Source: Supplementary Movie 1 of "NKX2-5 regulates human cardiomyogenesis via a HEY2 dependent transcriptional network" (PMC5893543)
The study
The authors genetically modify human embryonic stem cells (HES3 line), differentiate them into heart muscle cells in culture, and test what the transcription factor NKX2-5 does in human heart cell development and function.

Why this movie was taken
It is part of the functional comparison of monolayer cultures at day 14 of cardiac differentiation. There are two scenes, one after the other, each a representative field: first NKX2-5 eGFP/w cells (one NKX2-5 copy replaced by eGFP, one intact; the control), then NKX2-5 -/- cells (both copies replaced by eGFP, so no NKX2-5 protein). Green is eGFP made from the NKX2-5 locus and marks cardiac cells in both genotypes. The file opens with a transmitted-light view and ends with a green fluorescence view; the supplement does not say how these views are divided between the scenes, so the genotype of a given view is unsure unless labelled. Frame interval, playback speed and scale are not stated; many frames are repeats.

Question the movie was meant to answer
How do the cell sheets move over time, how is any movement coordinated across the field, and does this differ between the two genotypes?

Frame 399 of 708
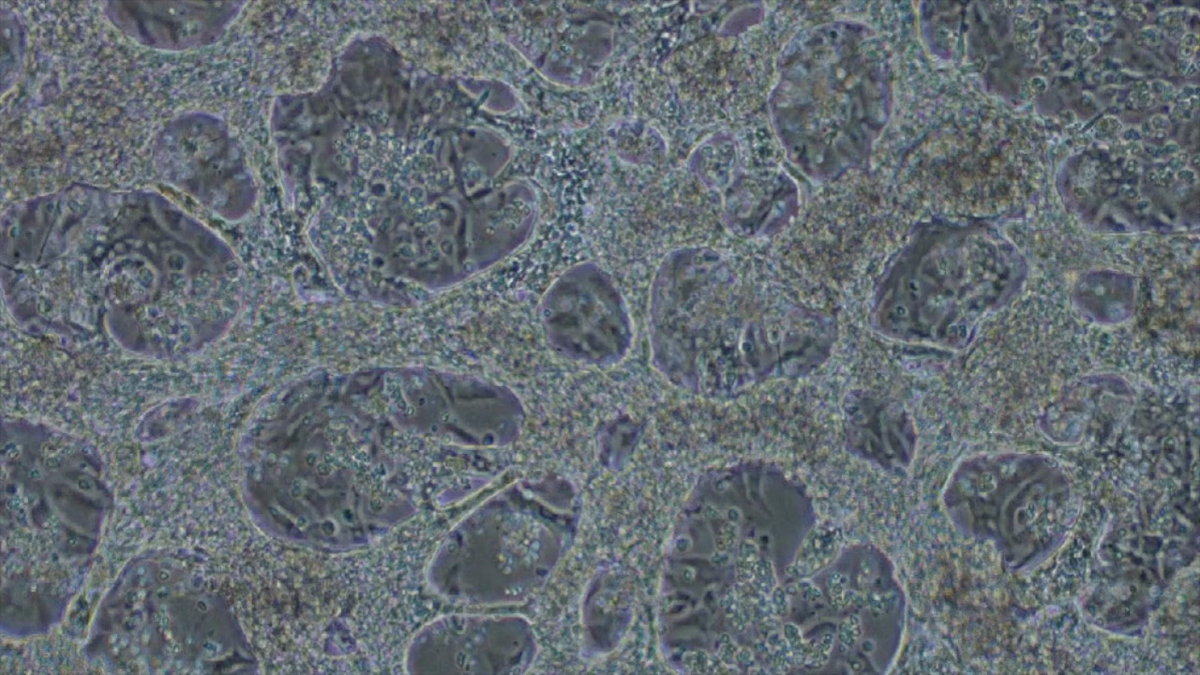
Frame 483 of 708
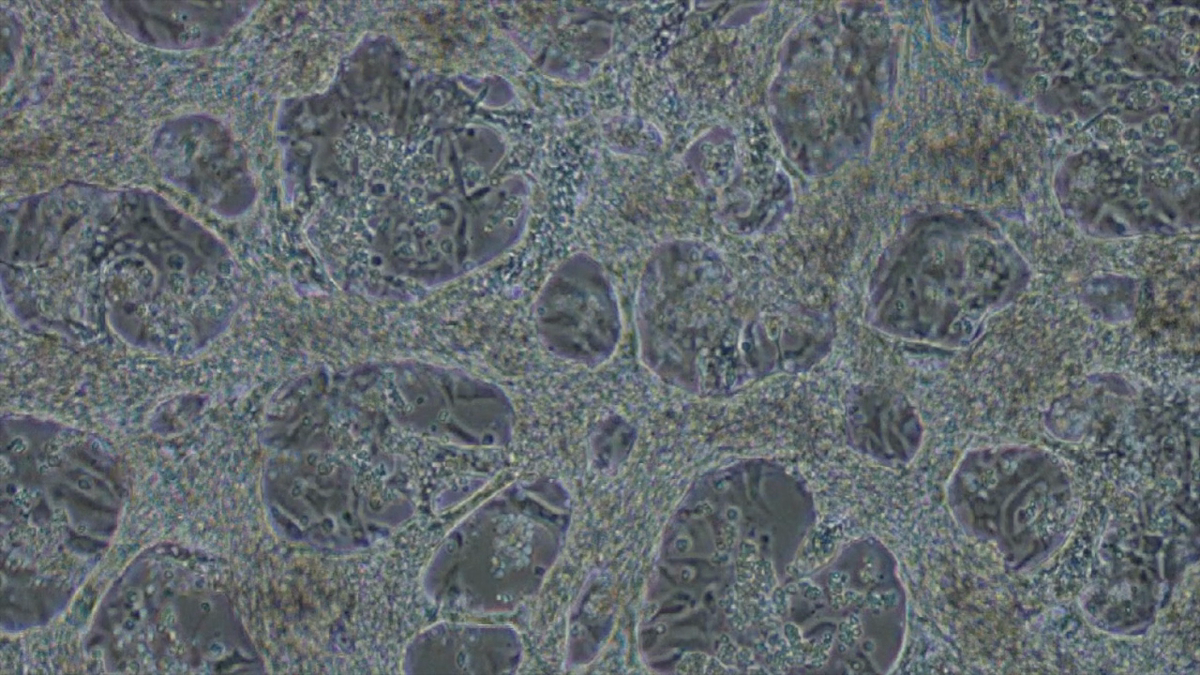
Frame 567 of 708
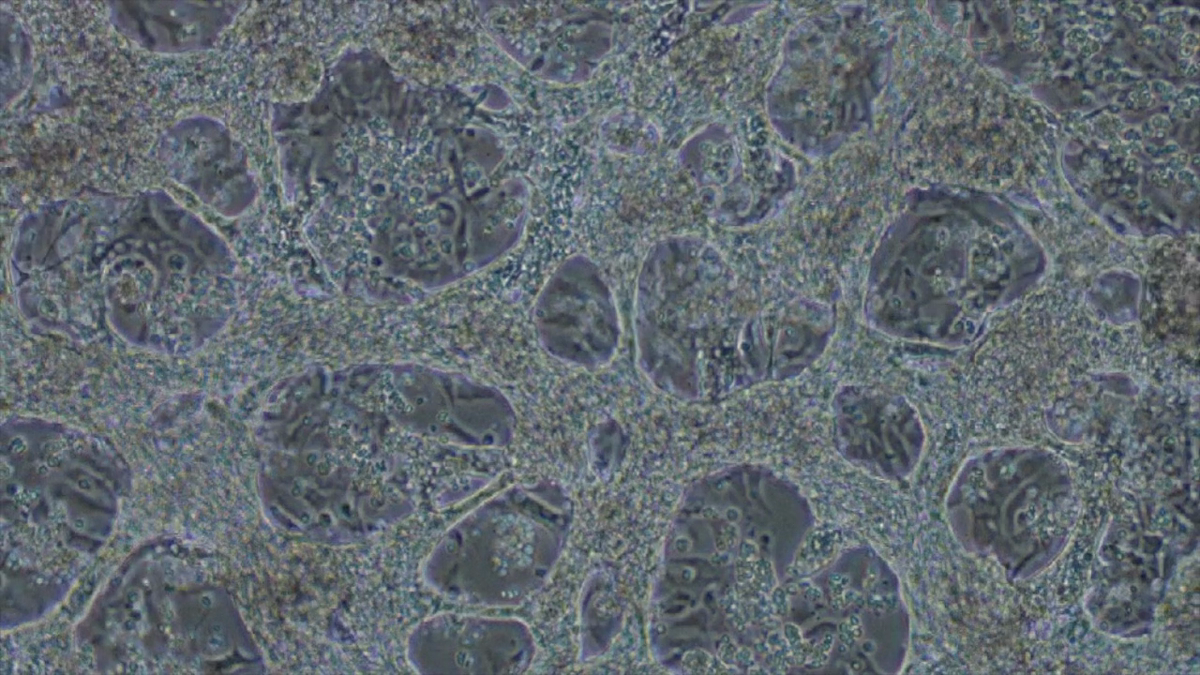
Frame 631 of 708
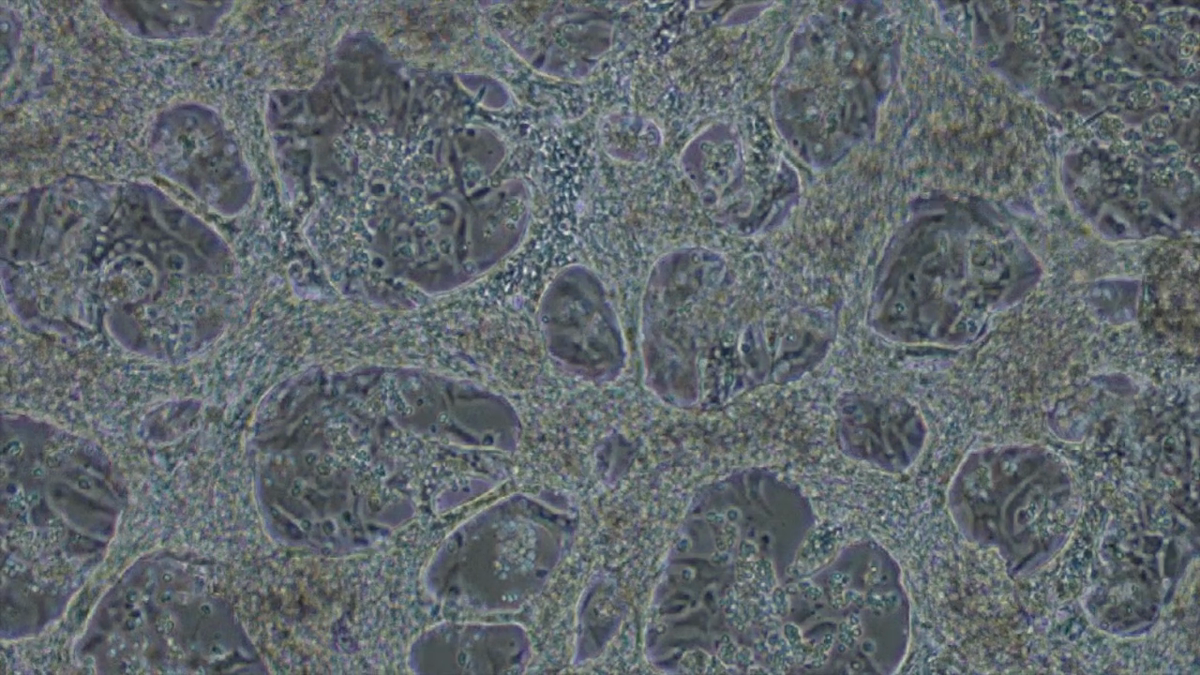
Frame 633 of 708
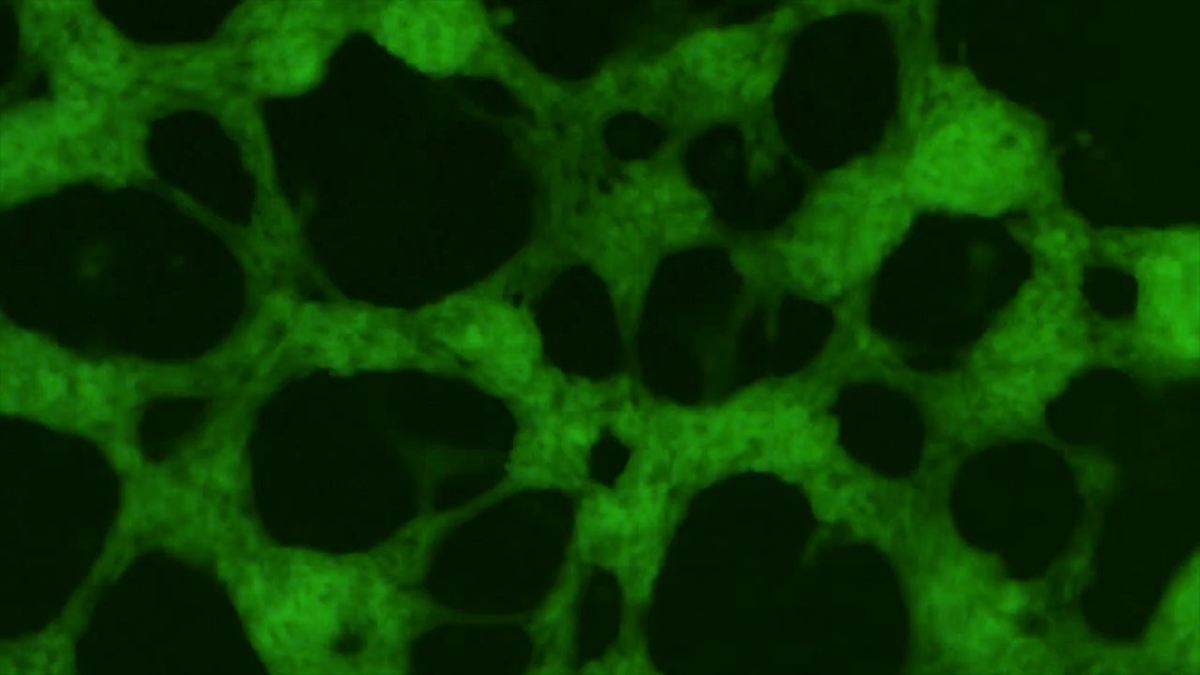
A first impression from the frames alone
Regions of one physically continuous null sheet keep drifting rhythms, with the regional order reversing. Frames: the upper right ends its stroke about a third of a cycle after the centre at first, aligns with it near frame 528, leads it near 602, and is almost opposite to the lower left in the fluorescence view. The control keeps one right-to-left order in every beat. Inference: a fixed conduction path, however slow, gives a constant lag, so a lag that passes through zero points to several weakly coupled pacemaking domains. This goes beyond weak beating, because every domain still contracts and recoils. Limits: one field, about six transmitted-light cycles, many repeated frames, and the two null views are separate recordings.

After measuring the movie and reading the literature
Mutant heart-cell sheets beat in drifting regions
In two filmed sheets of human heart cells lacking NKX2-5, the lag between some joined regions shifted by about half a beat within a few beats, whereas one control sheet and one rescued sheet held their lags.

Untested first: these films show motion, not voltage or calcium, with one field per condition. Separate pacemakers, weak coupling and genotype as the cause are inferences.

If a sheet has one clock and a fixed conduction path, each place follows every other by a constant lag. That holds in the control and fails in the null sheet. Control blocks share a period near 21.7 frames. Null blocks fall into contiguous patches: about 40-42 frames in the left-middle, 37.5 in the far upper left, 35-36 on the right. Area strain shows similar patches. Between the first and last two cycles, control blocks keep their lags (agreement 0.953) and null blocks do not (0.454); raw intensity, without tracking, agrees (0.998 and 0.513).

The drift is uneven. Of 11 null regions compared with the upper right, 2 shift by more than 0.3 cycle, 6 by 0.11-0.23 and 3 by less than 0.1. It builds in the middle beats and is nearly flat in the last two; the left-middle's long period rests partly on one 48-frame interval. No region gains a full beat.

The first reader's order of events is only partly right. The upper right ends late against the centre at first and level near frame 528, but does not lead near 602. The largest change, against the left-middle, passes antiphase rather than zero. Opposition in fluorescence rests on about four images per beat.

In Supplementary Movie 3, one patch of the untreated null line slips 0.44 cycle, though most of that field keeps one clock; the same line with NKX2-5 induced holds its lags, over fewer beats. In total, drift is seen in 2 of 2 null-type fields and 0 of 2 NKX2-5-expressing fields.

A single source with constant lag does not fit these two fields. Weakly coupled regions that partly entrain one another fit best (about 60%). One source with a delay that varies from beat to beat remains possible (about 27%), and holes or narrow bridges may matter more than genotype.

The paper already reports the asynchrony, as calcium R2 of 0.23 against 0.69, with loss of connexin 43 and rescue. In what I read it gives no lag over time. Rat monolayers with lower Cx43 have more activation sites, but GJA1 knockdown in human tissue left beating synchronous. This is a sharper description of a reported phenotype, not a new mechanism.

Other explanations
1. One source with delay or route varying from beat to beat, 1:1 throughout: about 27%. For: changes stay below one cycle and saturate; one long interval accounts for part of the shift. Against: delay must grow by about half a cycle within about 4 beats, and by 0.44 in Movie 3. A single source with CONSTANT lag does not fit either null-type field, if motion follows activation.
2. Passive tugging between neighbours: about 8% as the whole explanation, but probably part of it at boundaries; centre-middle strain nearly vanishes between about frames 520 and 600. Against: it needs two rhythms to mix.
3. Light, temperature or medium changing intervals unequally: about 4%. Not tested.
4. Tracking or video artefact: about 1%. Control and rescued scenes went through the same measure; the tracker-free check agrees in Movie 1.
Cross-cutting, not excluded: well geometry rather than genotype. The Movie 1 null sheet has more holes and narrower bridges than the control, and n is one field each.

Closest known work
Nearest: PMC5893543 (source, opened by passages): same cells and movie; asynchrony given as one correlation coefficient. Left as new: some regional lags change with time.
PMC4452796 (opened by passages): rat monolayers on PDMS, with lower Cx43 mRNA, more activation sites and more variable intervals; authors suggest low Cx43 exposes intrinsic rhythms. Same kind of mechanism; other species and cause.
PMC13271624 (opened by passages): Cx43 vesicles improve synchrony in hiPSC cardiomyocytes; no NKX2-5.
PMC12371756 (opened by passages): GJA1 knockdown in hiPSC tissue left beating synchronous; speaks against Cx43 alone.
PMC517946, PMC9750028: seen only as search abstracts (cells synchronising after contact; a model of coupled pacemaker cells).

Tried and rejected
Loop or splice in the null view: none found. Upper right leading the centre near 602: not supported for the upper, middle or lower centre peaks (605 against 603, 601 and 595). By strain the upper right leads the upper centre at first and follows by 2-4 frames at the end, the opposite direction to the claim. A lag through zero for the strongest pair: it passes antiphase. Displacement sign is arbitrary, so order was re-read from strain; upper-right strain is small and double-peaked in beat 1. Null fluorescence period maps: unreliable, 10 images. Control far upper-left strain: too noisy to use, but it wandered. Movie 3 fluorescence scenes not measured. Ten searches gave no earlier report of drifting domains in NKX2-5-null sheets, but they match only titles and abstracts.

